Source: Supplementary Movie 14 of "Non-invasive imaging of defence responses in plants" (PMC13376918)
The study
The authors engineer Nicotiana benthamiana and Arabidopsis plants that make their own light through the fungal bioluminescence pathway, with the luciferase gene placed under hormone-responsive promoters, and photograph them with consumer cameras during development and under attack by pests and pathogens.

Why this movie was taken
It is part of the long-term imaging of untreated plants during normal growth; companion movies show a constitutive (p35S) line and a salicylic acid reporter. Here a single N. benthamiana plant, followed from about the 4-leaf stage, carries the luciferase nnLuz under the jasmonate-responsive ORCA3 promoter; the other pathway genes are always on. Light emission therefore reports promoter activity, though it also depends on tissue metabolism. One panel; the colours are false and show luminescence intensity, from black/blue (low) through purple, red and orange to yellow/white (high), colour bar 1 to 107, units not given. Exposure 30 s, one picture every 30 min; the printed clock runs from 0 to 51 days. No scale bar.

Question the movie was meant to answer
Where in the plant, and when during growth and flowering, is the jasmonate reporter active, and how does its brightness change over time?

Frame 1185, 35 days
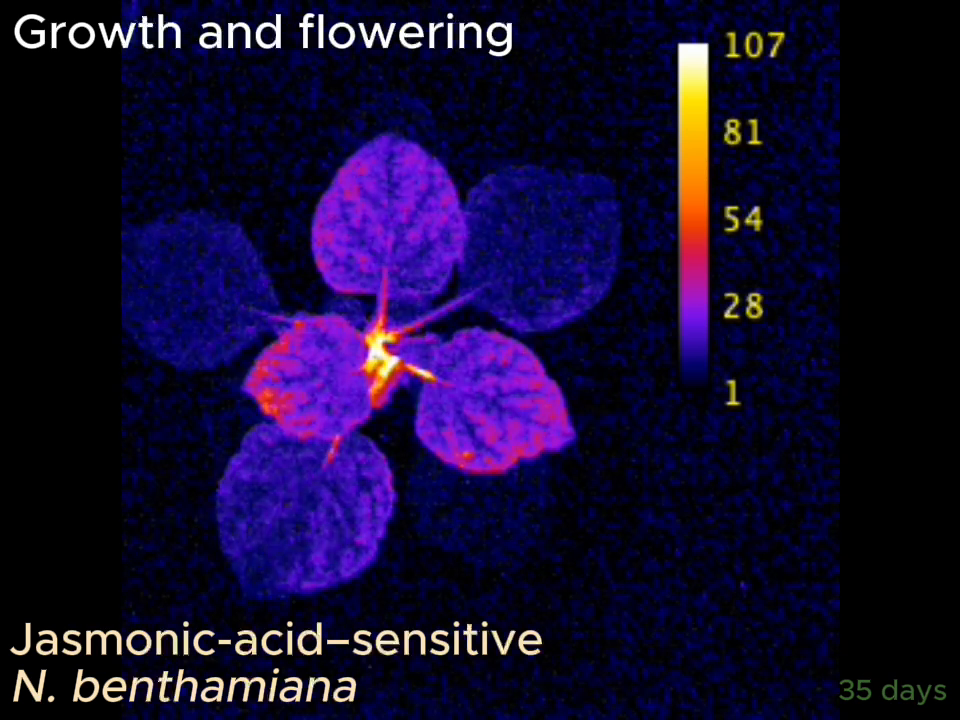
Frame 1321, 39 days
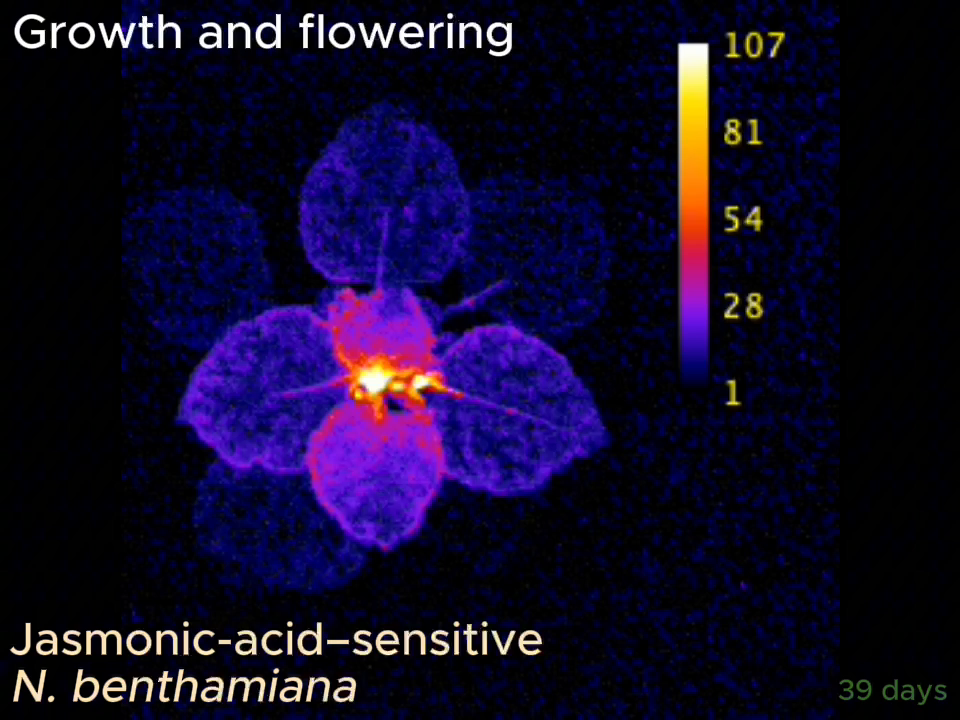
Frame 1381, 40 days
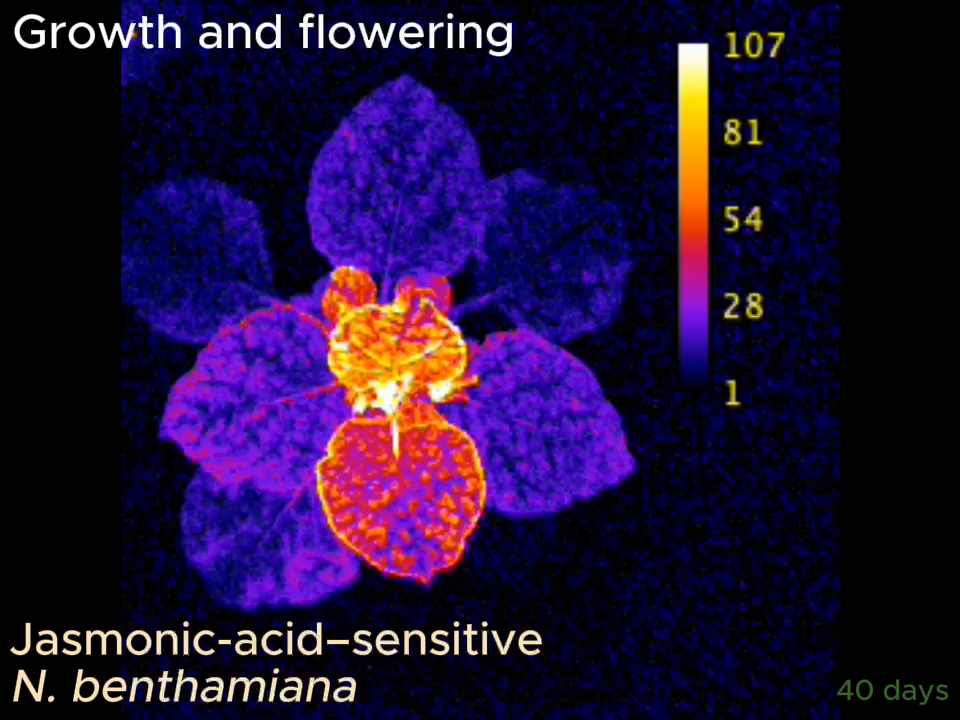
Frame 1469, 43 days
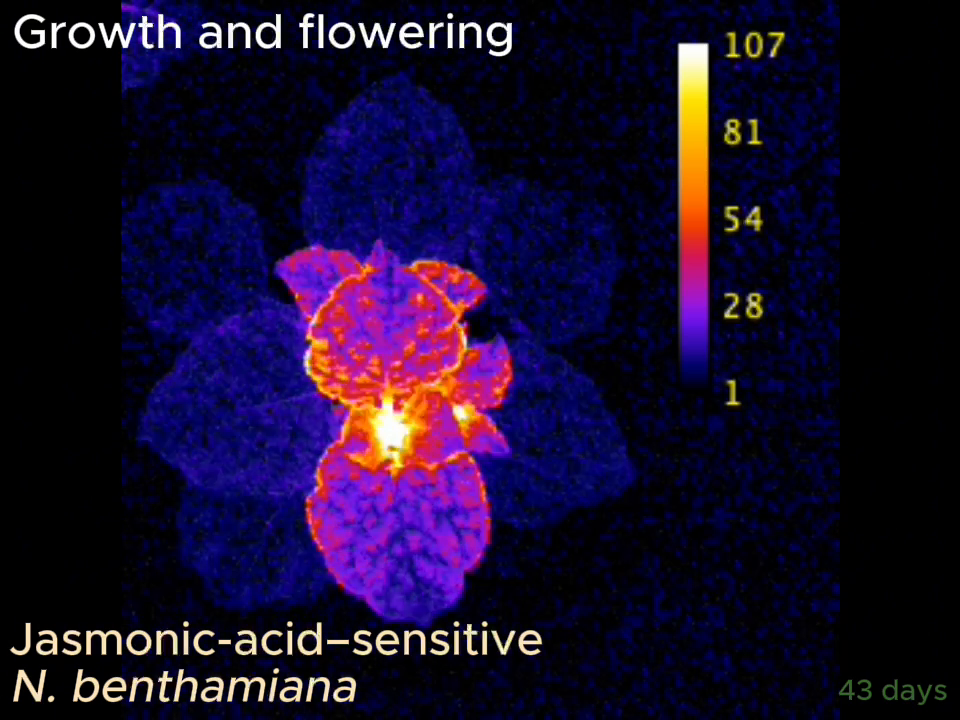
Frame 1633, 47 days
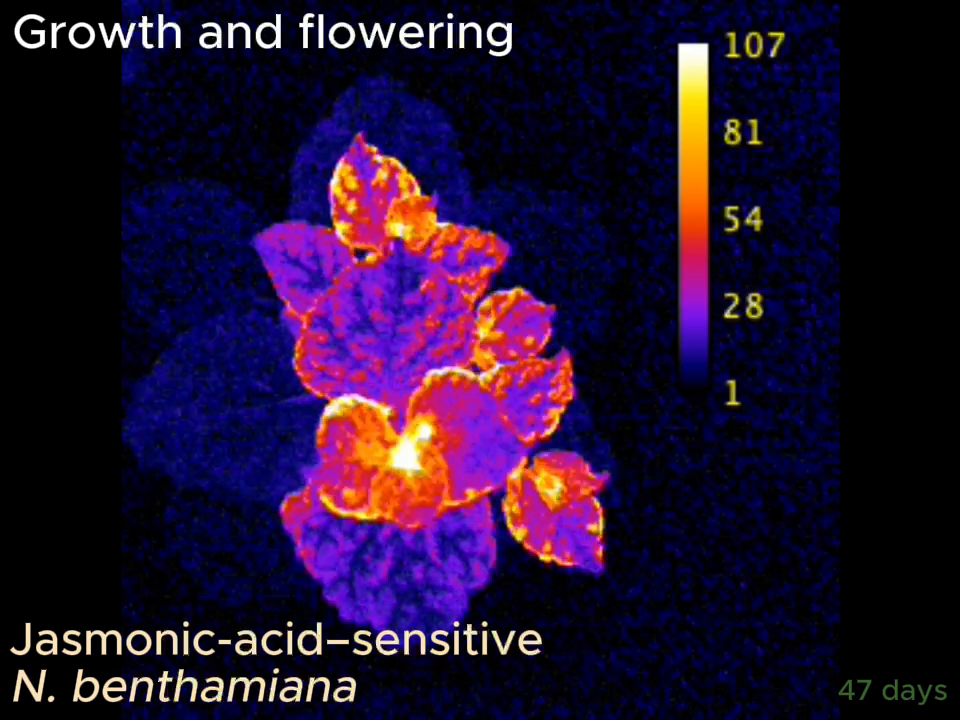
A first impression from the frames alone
Reporter sits in patchy islands between the veins and leaves young veins dark, the reverse of the constitutive plant. Seen: from day 35 the lamina breaks into bright islands separated by dark midribs and side veins. On days 40-43 the islands are coarse and uneven even within one intervein area. According to the notes, constitutive midribs outshine the lamina, so veins can make light when nnLuz is always on. Established: jasmonate synthesis and wound responses are often associated with vasculature, so low output there is not the obvious expectation. Inference: ORCA3 activity, or jasmonate perception, is higher in mesophyll and may vary between neighbouring cell groups. Puckered lamina or uneven thickness could also produce islands, and only one plant per line is available.

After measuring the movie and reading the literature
Jasmonate reporter glows between veins, not along them
In one undisturbed young tobacco plant carrying a jasmonate-responsive light reporter, young leaves glow between the veins and leave much of the vein network dark, in a pattern that stays fixed for one to two days; the authors already report the dark veins, and the bright "islands" are most simply the leaf areas that the veins enclose.

A young leaf of the jasmonate-reporter plant looks like a quilt: bright pads of lamina divided by dark lines. The first reader asked whether the reporter is active between veins and silent in young veins, unlike the constitutive plant.

First, what cannot be tested here. No blade was flattened, no second age-matched reporter plant was filmed, no image resolves cells, and I did not profile side veins singly. The cause therefore stays open.

The quilt itself is real. A dark branching network is visible on at least two main blades and on side-shoot leaves. It moves with the leaf: 13 of 13 registered comparisons on two blades correlate 0.82-0.94, against at most 0.64 for wrong or mirrored patches, and a smooth mature leaf scores no better than chance. In 4 of 4 reporter patches the dim fifth emits 0.56-0.70 of the bright fifth; in 9 of 10 constitutive patches it emits 0.73-0.97, the exception reaching the leaf rim.

Several measurements count against a simple reversal. Constitutive patches also keep a fixed, weaker mottle (9 of 10). Constitutive midribs are bright at the base (7 of 7) but dim at the tip (7 of 7). Reporter midribs are dim at the base in 6 of 9 profiles and bright in 3, and petioles are among the brightest parts. My ridge-versus-valley statistic did not separate the lines.

Why are veins dark? Missing substrate is unlikely. The salicylate-reporter plant comes from the same luciferase-less masterline and its veins are bright; veins of the jasmonate line light up after Pectobacterium. Lower promoter output over healthy veins is my best reading, at about 55%. Puckering is the main rival, at about 33%: smooth mature leaves show no islands. 'Mesophyll' and 'jasmonate' as causes are inferred, not seen. No cell-group mosaic is needed: areas enclosed by veins suffice.

The source paper already says that leaf veins of this line 'emitted little light', contrasts them with the salicylate line, suggests hormone antagonism, and shows the patchy young blades in Supplementary Fig. 21. Left as new are numbers for contrast and persistence, and the midrib exceptions. Mesophyll-rich jasmonate output is known from an induced Arabidopsis reporter (PMC7677359).

Verdict: a real pattern in one plant, reported by its authors in its main point, with islands most simply anatomical. Flattened, age-matched blades of several plants per line, imaged as a registered ratio, would settle how much is geometry.

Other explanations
(a) Puckering/thickness: bulges emit more per pixel, sunken veins less. For: bright rims, quilted look, no islands on smooth mature leaves, weaker mottle and dim distal midribs in p35S. Against: p35S basal midribs and WRKY70 veins bright. About 33% as main cause; the deciding test (flattened blades) cannot be run here. (b) Low luciferin in veins: against, WRKY70 plant from the same masterline and infected ORCA3 veins are bright. About 5%. (c) Noise, compression, display scaling: against, 13 of 13 matches at 0.82-0.94 versus nulls at most 0.64. Under 3%. (d) Salicylate-jasmonate antagonism in veins (authors' suggestion): a deeper cause under the main reading, untested; about 15% given that reading. (e) Mosaic of cell groups within one intervein area: not resolved; about 4%.

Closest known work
PMC13376918 (source, opened): the same plants, dark ORCA3 veins and bright WRKY70 veins stated. What is left as new is small: numbers for contrast and persistence, the bright basal-midrib exception, and the dim distal midribs of p35S. PMC7677359 (opened, passages): Arabidopsis COLORFUL-VSP2pro, MeJA-induced output 29.4-fold in mesophyll versus 8.7-fold in pavement cells; same idea of mesophyll-rich jasmonate output, but a different species, promoter and induction, and no vein comparison found. PMC7164954 (opened, passages): fungal-pathway reporter under ODORANT1; no vein pattern found. PMC4338584 (Jas9-VENUS): search result only, not opened.

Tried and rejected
Elongated valley/ridge Hessian ratio: did not separate the lines. Whole-blade affine registration: unstable, 0.22-0.72, replaced by patch search with nulls; that search fits and scores the same patch, hence the nulls. Fixed-coordinate midrib lines failed where leaves moved (frame 1565). The p35S patch at 0.60 touches the rim and is reported but set aside. Background autocorrelation unusable, as the region was probably not plain background. No repeated images among kept frames from 921 on. Correction: the first draft counted seven p35S patches at 0.73-0.85; there are eight.

